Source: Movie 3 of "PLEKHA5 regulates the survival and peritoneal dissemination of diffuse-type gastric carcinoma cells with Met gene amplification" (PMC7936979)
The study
The authors work with human diffuse-type gastric carcinoma cell lines that carry extra copies of the Met receptor gene. They use siRNA to reduce Met or PLEKHA5, a poorly characterised protein, and test what each does in these cells.

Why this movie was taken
It is the PLEKHA5 siRNA condition of a live-imaging set; companion movies show control siRNA and Met siRNA. 58As9 cells were transfected with PLEKHA5 siRNA for 2 days, then stained and imaged in an IncuCyte system with a 10x objective. Left panel: phase contrast. Right panel: fluorescence of the same field. Red: nuclei (NucLight Red BacMam). Green: Annexin V reagent, a marker used to detect cells undergoing apoptosis. One frame per hour for 72 h, played at 10 frames per second; time zero is the start of imaging, not of transfection. No clock or scale bar is visible in the frames supplied.

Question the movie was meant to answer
After PLEKHA5 siRNA, do cells become Annexin V positive or not, how many and when, and what happens to their shape and number?

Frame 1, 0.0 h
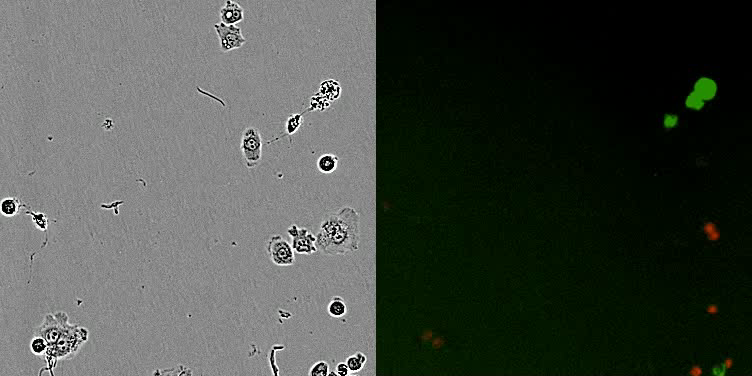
These are 58As9 cells, a diffuse-type gastric carcinoma line that carries extra copies of the Met receptor gene. In such cells, Met commonly signals continuously and supports survival and growth through pathways such as PI3K-AKT and ERK. PLEKHA5 has a pleckstrin homology domain, so it may act at membranes, and the movie asks whether these cells can live without it. Healthy cells keep phosphatidylserine on the inner leaflet of the plasma membrane. Apoptotic caspases cause its exposure outside, where Annexin V binds, though Annexin V also enters cells whose membrane has ruptured.

After two days of siRNA, the population is sparse and already mixed. Some cells are spread and adherent, including a broad, thin one with two adjoining labelled nuclei, probably binucleate. Others are round and Annexin V-negative, which could mean mitosis, weak adhesion or early distress. Three neighbouring cells, shrunken or granular and joined by thin strands, bind Annexin V strongly, as does one in the lower cluster. Death therefore began before imaging, but without the control movie it cannot be assigned to PLEKHA5 loss; transfection stress could contribute. Many intact cells lack nuclear label, probably because BacMam expression is incomplete or still rising, so phase contrast is the safer guide to cell number.

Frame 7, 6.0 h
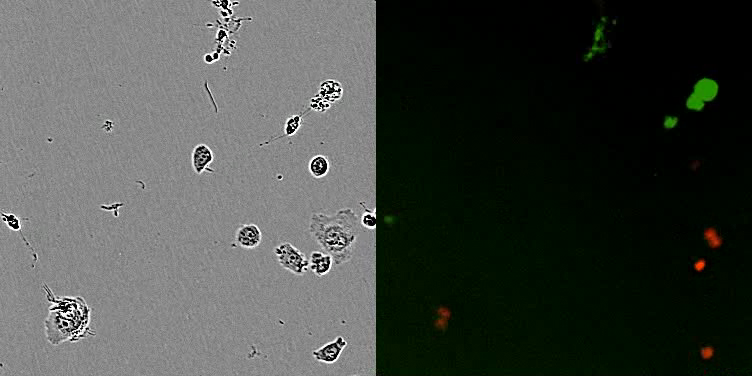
Two neighbouring cells die almost together, and the order of events is clear. Both stay spread until 3 h, collapse by 4 h, then break into blebs and fragments by 5 h. Annexin V first appears at 5 h, but strongly only on the cell lying fully in view; its partner at the field edge fragments just as thoroughly with barely detectable signal. Contraction before phosphatidylserine exposure suggests caspase-driven, actomyosin-powered dismantling, though caspase activity is not shown, and Annexin V alone would nearly miss one of these two deaths. Their shared timing could reflect a common stress or contact between them. The thin, process-bearing cell at the opposite edge also gains weak Annexin V, first clear around 4 h.

Other cells remain negative and active. One elongated cell migrates, trailing a retraction fibre, and a round labelled cell moves up to the broad cell and briefly extends protrusions, so rounding alone does not mean death. Another rounds by 2 h and stays undivided, longer than a typical mitosis, perhaps from weakened adhesion or mitotic delay. On the other binucleate cell, an unlabelled, Annexin V-negative round body moves from the margin over the paired nuclei by 3-4 h and is no longer distinct by 6 h; it may be riding on the surface or being taken in. Nuclear label rises in several cells, supporting ongoing BacMam expression.

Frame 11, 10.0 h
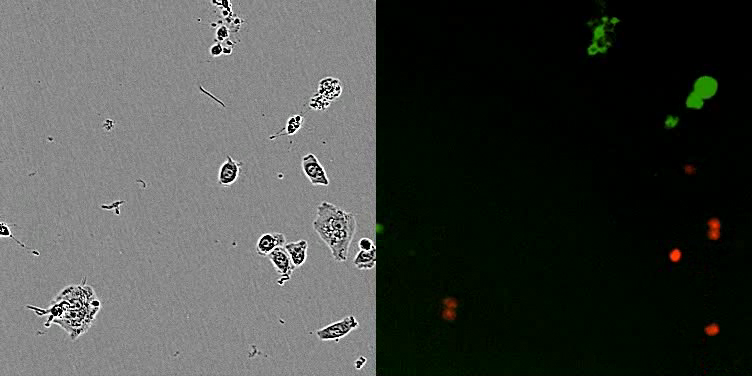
No further cell begins to die over these four hours: Annexin V stays confined to the cells already marked, and the survivors adhere and move. The round cell just below the dead trio gradually respreads, becoming angular by 8 h and elongated by 10 h, without dividing. Its rounding was therefore reversible, more like weak adhesion than early death, and its nuclear label rises meanwhile.

The brightly labelled cell leaves the broad cell with its elongated neighbour, and they meet a round cell to form a Annexin V-negative trio by 10 h. Another cell rounds at 7 h, then puts out protrusions and migrates. Both broad cells with paired nuclei reshape their margins but remain undivided, so binucleation now looks likelier.

In the fragmented pair, Annexin V resolves into rims around rounded bodies, as expected for phosphatidylserine on their membranes; these bodies are probably swelling, with no phagocyte visible to clear them. Survival could reflect incomplete knockdown or cell-to-cell variation.

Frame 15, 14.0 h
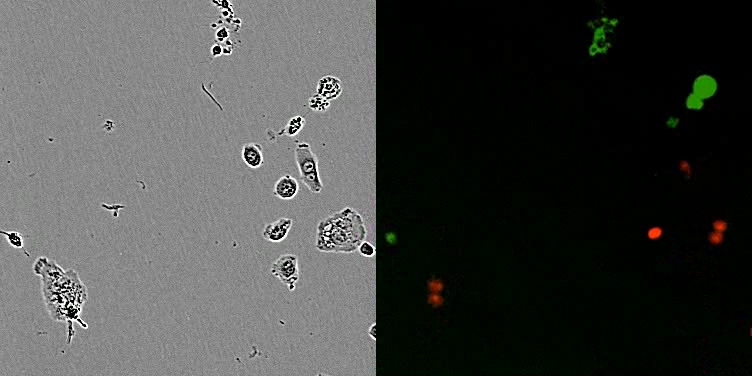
No newly dying cell appears in these four hours. The Annexin V-negative trio instead breaks up by 11 h: its brightly labelled member stays attached and motile, while one neighbour moves off and remains round. Contacts here are transient, perhaps reflecting the weak cohesion typical of diffuse-type carcinoma.

The third member rounds at 11 h, looks two-lobed at 12–13 h, then becomes one spread, granular outline by 14 h without binding Annexin V. A cleavage furrow that regressed would explain this and leave a binucleate cell, but reversible blebbing or overlapping daughters are also possible, and its nucleus is unlabelled. Both broad cells keep their paired nuclei close while reshaping, and one extends a lobe.

The process-bearing Annexin V-positive cell shifts into the field at 14 h, probably pulled by an attached strand, so its stronger signal is partly entry. Signal fades in the smallest of the dead trio, perhaps through membrane shedding or breakdown. The lower labelled cell migrates almost out of view, so that loss is not death.

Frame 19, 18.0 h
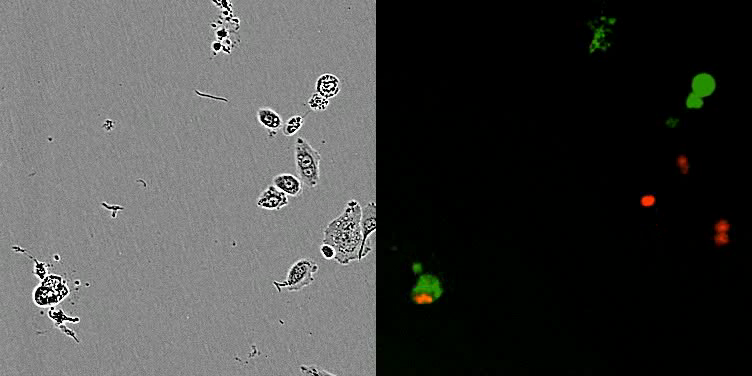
The binucleate broad cell beside the process-bearing corpse now dies by apoptosis, the first new death since the fragmented pair. It is still spread with two pale nuclei at 15 h. By 16 h it has collapsed, leaving retraction strands, and its nuclear label is compact and much brighter, probably because chromatin condensation and rounding concentrate it rather than from new expression. At 17 h the nuclear label separates into unequal pieces as faint Annexin V appears, and by 18 h Annexin V is strong across the blebbed body. Contraction and nuclear condensation thus again precede detectable phosphatidylserine exposure.

The corpse reached this cell by 15 h, probably dragged by shared strands, but whether contact contributed is unknown. The other broad binucleate cell stays spread and Annexin V-negative, meeting a cell that enters the field, so binucleation alone does not set the time of death. The brightly labelled cell migrates to the persistently round cell, which loses its round outline by 18 h without dividing, again indicating reversible rounding.

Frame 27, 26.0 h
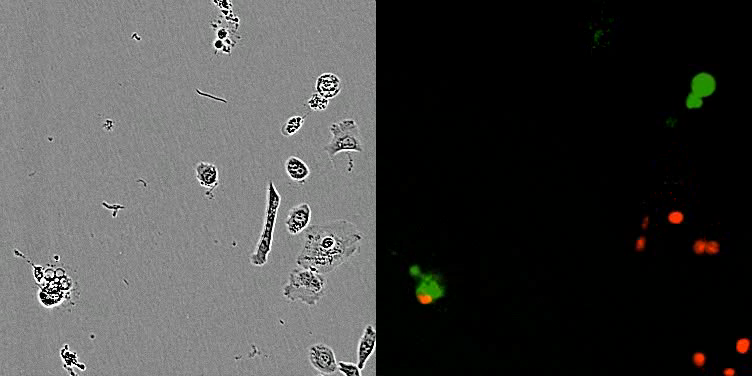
No new cell becomes Annexin V-positive over these eight hours; the survivors remain adherent and motile. The cell with the unevenly two-lobed nucleus, compact at 25 h, stretches into a long spindle by 26 h, its nuclear label drawn into two unequal pieces. Without collapse, blebbing or Annexin V, this looks more like a lobed or micronucleated nucleus stretched by cell elongation than apoptotic fragmentation, though later frames must test that. The broad cell keeps its paired nuclei and spreads further. A small round body waits at its margin until 22 h, lies against the nuclei by 23 h, and is ringed by a pale halo there at 25-26 h, so the cell is either carrying it on top or has engulfed it.

The recent corpse's Annexin V peaks near 23 h, and it grows clear, balloon-like blisters by 25-26 h, suggesting failing volume control and secondary necrosis. In the fragmented pair, and in the smallest of the old trio, Annexin V has nearly gone while the bodies remain, so instantaneous signal undercounts past deaths. Labelled cells migrate in at the lower edge, so their appearance is not proliferation.

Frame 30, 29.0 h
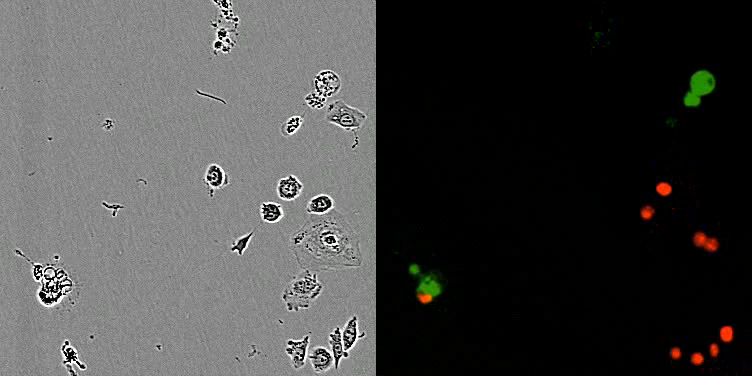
The long spindle cell recoils and apparently leaves a piece of its cytoplasm behind. By 27 h its two nuclear pieces have come back together as one uneven, probably lobed nucleus in a shorter cell body, while a thin tail points toward a small angular fragment with no detectable nuclear label. This supports reversible nuclear stretching over apoptotic fragmentation. The parent is round by 28 h, and both pieces stay Annexin V-negative. The fragment still elongates and changes shape to 29 h, so it probably keeps a working cytoskeleton without a nucleus. Traction against a firmly attached rear could have torn it off; a failed division is less likely but possible across the hourly gap. It should not be counted as a new cell.

No other cell begins to die. The broad binucleate cell separates from its lower neighbour and spreads into a smoother sheet, while an unlabelled round cell moves to its margin. More labelled cells enter at the lower edge by migration.

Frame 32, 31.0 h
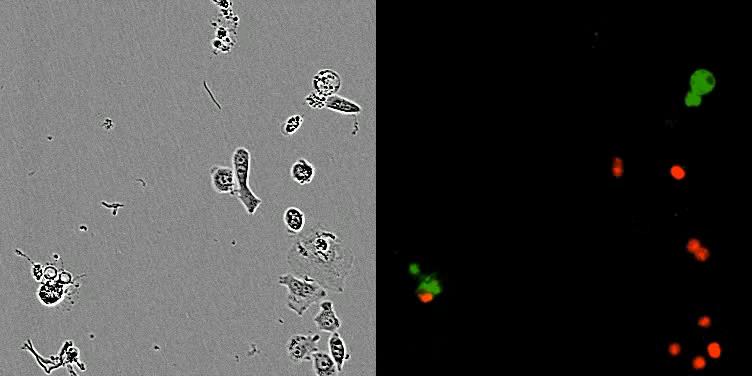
The cell with the uneven nucleus re-elongates through the place where the angular fragment lay. At 30 h it is wedge-shaped, with its tail ending there, and no separate fragment remains. By 31 h it is a long dumbbell with a broad rear lobe, its nuclear label stretched along the same axis in the leading part. The fragment was therefore probably still tethered by a strand too thin to resolve, or has been rejoined, so my earlier reading of shed, nucleus-free cytoplasm is now doubtful. Repeated stretching and recoil without Annexin V suggests traction against a rear that releases poorly, not apoptosis.

No new cell becomes Annexin V-positive. The unlabelled round cell nearby sends out protrusions, spreads, and touches the elongated one by 31 h. The spread cell beside the oldest corpses narrows to a spindle but stays negative, so narrowing alone is not commitment to death. The lower labelled cells remain four while they rearrange, with no division seen.

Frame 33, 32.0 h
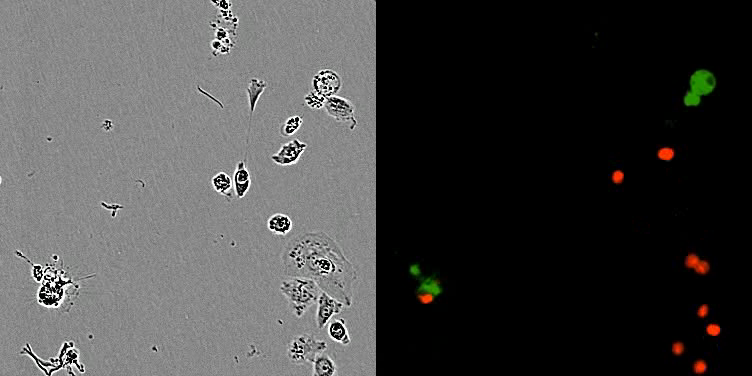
The cell with the stretched nucleus now splits its work between two ends: a nucleus-free, fan-shaped front lies far from the main body, joined to it by one thin strand. The fan's broad edge faces away from the body, like a lamellipodium pulling outward. The former rear lobe has been drawn in, and the nucleus has recoiled to a compact, brighter shape. The visible tether strengthens the idea that the earlier fragment was also tethered. Because the rear released this time, poor rear release cannot be the whole explanation; probably the front outruns a nucleus-bearing body that follows poorly. Compaction also preceded Annexin V in the earlier death, but this cell shows no blebbing or Annexin V.

The brightly labelled cell respreads and migrates, and the spindle beside the oldest corpses widens again, so both shapes were reversible. The most recent corpse loses its clear blisters, probably through rupture or deflation as secondary necrosis advances. No new cell binds Annexin V.

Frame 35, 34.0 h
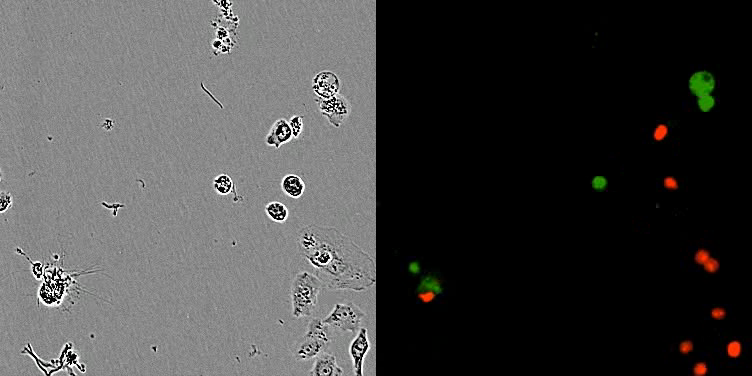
An unlabelled round cell beside the stretched cell now dies, the first new Annexin V-positive cell since the binucleate one. It rounds off by 33 h as faint Annexin V appears, and the signal is strong by 34 h without obvious fragmentation. Apoptosis with early phosphatidylserine exposure is likeliest, though Annexin V alone cannot exclude membrane rupture. It is probably the cell that spread at 31 h, so recent spreading did not guarantee survival.

The stretched cell reverses direction. At 33 h its distant front narrows and the tether fades, while the rounded body extends a new protrusion away from the dying neighbour. By 34 h the body has moved that way and the front is gone, either retracted or torn loose. The cell remains Annexin V-negative, so its nuclear compaction was not imminent death.

The old dead trio is being disturbed by living cells. The brightly labelled cell reaches its smallest member, whose Annexin V has almost vanished, at 33 h, and by 34 h that granular corpse has left its long-held place and sits against the cell: it has been picked up. The middle corpse, still strongly positive, now overlaps the spread cell beside it, so the signal there marks the corpse, not the neighbour. Sticking and engulfment are both possible.

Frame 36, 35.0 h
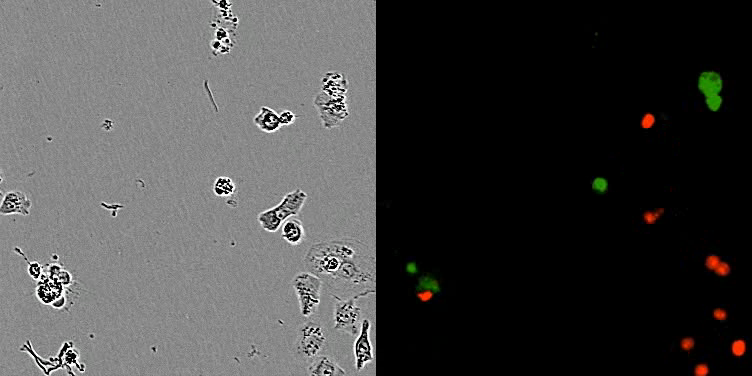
The cell with the uneven nucleus respreads within an hour, going from round to a broad, elongated body. Its nuclear label opens out again into a main lobe and a fainter piece along the cell's long axis. Its compaction at 34 h was therefore reversible, supporting a lobed or micronucleated nucleus deformed by migration rather than apoptotic chromatin collapse. A round, unlabelled cell now touches its side, and both are Annexin V-negative. The round cell at the opposite edge also spreads, showing again that detachment-like rounding often recovers here.

No new cell binds Annexin V. The recently dying cell keeps strong signal as its body becomes lumpier, consistent with apoptosis but without clear fragmentation. The large old corpse loses its smooth round outline yet stays Annexin V-positive, probably through late membrane collapse. Its remains and the middle corpse shift together with the spread cell beneath, so they are probably attached to it; engulfment remains unproven. The brightly labelled cell migrates with the smallest, signal-depleted corpse at its side. That corpse would escape an Annexin V count and could pass for a small living companion.

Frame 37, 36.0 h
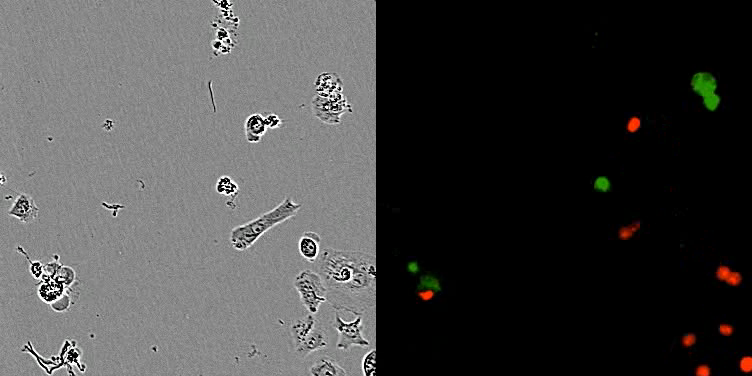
The cell with the uneven nucleus polarises again, stretching into a long rod within an hour, and its contact with the round, unlabelled cell is lost. Its nuclear label moves with the blunter end, away from that neighbour, while a fainter piece trails along the cell axis. The label dims slightly, as expected if the nucleus flattens. This fits migration deforming a lobed or micronucleated nucleus, and the round cell now lies beside the broad binucleate cell.

No new cell binds Annexin V. The recently dying cell becomes lumpier with a small protruding piece, supporting ongoing apoptotic blebbing. The binucleate corpse again carries enlarged, pale blisters, so the loss at 32 h was not final deflation; its membranes probably still swell and reseal or bleb.

The broad cell's paired nuclei shift together without dividing. Below it, one labelled cell pulls into an angular shape with concave edges, suggesting tension between adhesions, while another shortens and rounds at the field edge, still negative. The brightly labelled cell moves on with the faded corpse still attached.

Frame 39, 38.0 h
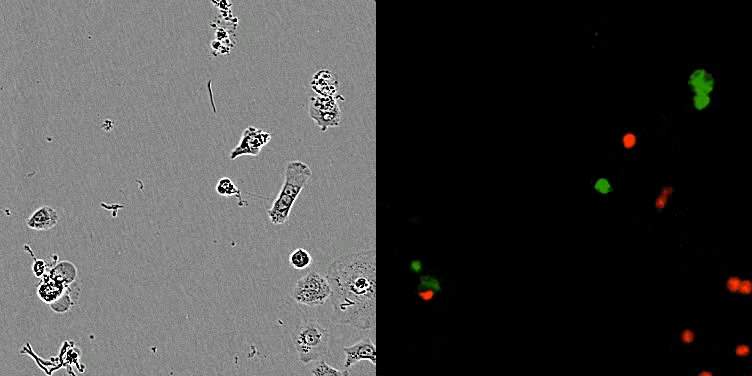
The cell with the uneven nucleus runs another contraction-extension cycle. It shortens and its nuclear label compacts at 37 h, then by 38 h it is a long rod again, with a broad, smooth leading end and its label dimmer and drawn into two pieces along the axis. Nuclear compaction thus tracks cell shortening, supporting mechanical deformation over apoptotic condensation. A fine strand now spans from the recently dying cell to this rod, probably a retraction fibre or membrane tether stretched as the rod moved away.

The brightly labelled cell spreads and polarises, with a trailing point by 38 h, while the granular, signal-depleted corpse stays pressed against its flank. In the spread cell under the oldest corpses, a small bright vacuole opens next to the middle corpse at 37-38 h; it could be a fluid-filled macropinosome or part of an attempt to take the corpse in.

No new cell binds Annexin V. The unlabelled round cell beside the broad cell stays round and negative, while the broad cell spreads further. Below, the angular cell's concave edges relax. The lower labelled cells drop to three because the round one leaves the field, not because it dies.

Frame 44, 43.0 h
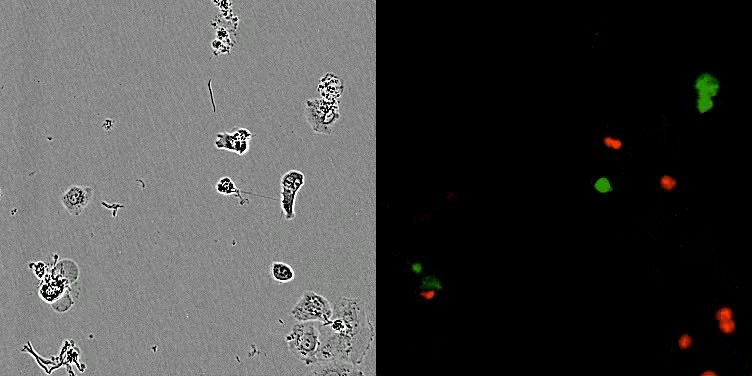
The brightly labelled cell appears to divide, the first convincing division here. It contracts at 39 h and is round by 40 h. Its nuclear label is paired at 41 h and forms two compact, similar-sized bodies in separate lobes at 42 h. By 43 h they lie side by side as the cells begin to respread, so whether cytokinesis is complete is unclear. Respreading and absent Annexin V favour mitosis over apoptotic fragmentation, though later frames must confirm it. The cell carries its faded corpse throughout, so bearing one does not stop mitotic entry or chromosome separation.

No new cell binds Annexin V. The cell with the uneven nucleus migrates to the round cell by 40-41 h, then reverses. At 40 and 43 h it shows two rounded nuclear bodies of unequal label, so it is more likely binucleate or multinucleate than merely lobed. Its strand from the dying cell persists, apparently lengthening and swinging with it, so it is probably a compliant membrane tether. The broad cell becomes a spindle at 42 h and respreads among its lower neighbours by 43 h, its nuclei still paired. The vacuole beside the oldest corpses elongates. A lower labelled cell leaves at the edge. The migrating cell above the binucleate corpse gains faint nuclear label, probably from late BacMam expression.

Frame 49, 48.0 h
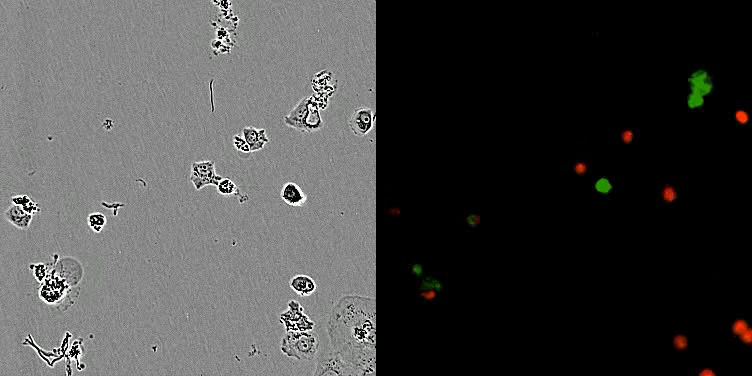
The brightly labelled cell completes its division: its two nuclei separate by 44 h, and by 45 h two adherent daughters part and migrate, both Annexin V-negative. One daughter inherits the faded corpse. PLEKHA5 siRNA therefore has not blocked proliferation in every cell here.

The cell with the uneven nuclei probably enters mitosis too. It rounds by 44 h, and at 46-47 h its nuclear label narrows into a bar resembling a metaphase plate seen edge-on. By 48 h the label is broad again and the cell is still round and undivided. The plate may have tilted or loosened, or mitosis may be delayed or failing, perhaps because of abnormal chromosome content.

The faintly labelled migrating cell dies: it stays spread through 46 h, shrinks at 47 h and shows an Annexin V rim at 48 h. Contraction again precedes detectable phosphatidylserine exposure, favouring apoptosis.

The cell beneath the oldest corpses stays Annexin V-negative while its vacuole swells to a large clear space still touching the middle corpse. Below, one neighbour of the broad cell crumples but remains negative, while the broad cell spreads widely with paired nuclei. Labelled cells entering at both sides are migrants.

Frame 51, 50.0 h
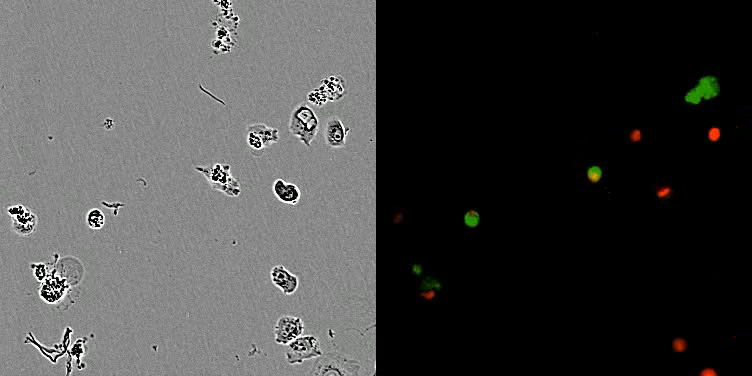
The cell with the uneven nuclei is still trying to divide. It stays rounded, and its broad nuclear label narrows at 49 h and becomes a tight bar by 50 h, while the body lengthens and notches roughly across the bar's axis. This fits a metaphase plate realigning or turning edge-on, not mitotic exit. At least four hours without visible chromosome separation suggests mitotic delay, though its cause is unknown; the notch could be an early furrow or a large bleb. It remains Annexin V-negative.

The newest dying cell progresses from an Annexin V rim to strong signal as its nuclear label shrinks. One of the two recent daughters crawls onto the cell that died at 33-34 h, and that corpse, fixed in place for about 14 hours, now moves with it. The overlapping signals therefore mark a picked-up corpse, not a new death; engulfment is unproven. Its sister still bears the older, faded corpse, so both daughters now carry one.

The vacuolated cell beside the oldest corpses pulls away with its vacuole, and Annexin V stays with them, arguing against engulfment there. The crumpled lower cell recovers its outline. The broad binucleate cell leaves view by 49 h, its fate unknown.

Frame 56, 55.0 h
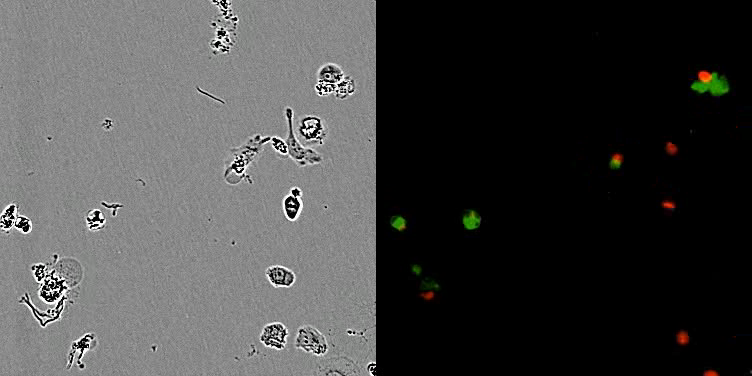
The cell with the bar-shaped nucleus remains blocked in a probable metaphase: rounded for about 11 h, it shows no visible chromosome separation or Annexin V. In many human cell lines mitosis takes about an hour. Its plate-like nuclear label tilts repeatedly, and a knob of cytoplasm comes and goes at different places, so the notch at 50 h was probably a bleb rather than a furrow. An unsatisfied spindle checkpoint could explain this, possibly because of abnormal chromosome content, but PLEKHA5 loss cannot be singled out.

At the field edge, a faintly labelled cell draws into a compact body by 51 h and becomes Annexin V-positive at 52 h, a new, probably apoptotic death.

The daughter keeps migrating with its corpse, whose Annexin V signal, steady for hours before pick-up, falls by more than half between 50 and 55 h while a stationary corpse nearby keeps brightening. Breakage, digestion or quenching inside the daughter could explain this, so engulfment gains support without being shown. Another labelled cell crawls onto the oldest corpses, so that overlap is not death. The vacuolated cell rounds and its vacuole shrinks, still Annexin V-negative, while the other daughter reaches it, bearing the faded corpse.

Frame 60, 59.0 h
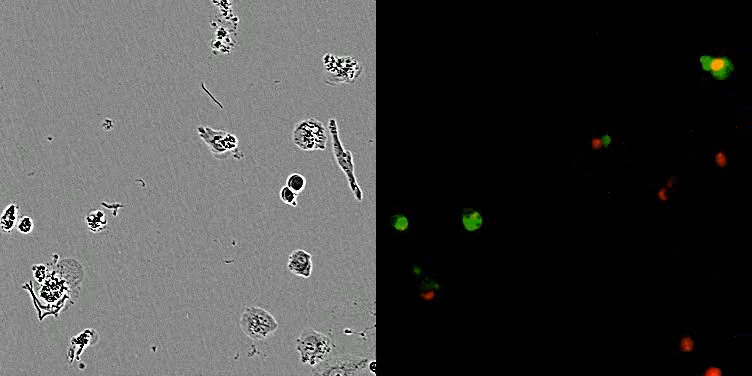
The cell held in probable mitosis finally breaks out, unevenly. Its nuclear label is still a bar at 56 h, broadens at 57-58 h as the plate tilts or loosens, and by 59 h has become a crescent in one rounded body and a much fainter piece in the larger, smoother body beside it. After about 15 h in mitosis, this fits a division with badly unequal chromosome segregation, or slippage with a furrow. Early mitotic death with fragmentation is also possible, but both bodies are Annexin V-negative, so later frames must decide.

No new cell binds Annexin V. The labelled cell beside the oldest corpses shifts with them, as though they stick to its surface, and one daughter still carries its own corpse while its nucleus stays distinct. The other daughter loses its cargo: the granular, Annexin V-faded corpse it has borne since division touches the vacuolated cell at 56 h, is joined to it at 57 h, and by 58 h only one larger, granular outline remains. The corpse has passed from one living cell to another, by sticking or by engulfment; fusion of two living cells is not needed. Freed of it, the daughter breaks contact and elongates into a spindle.

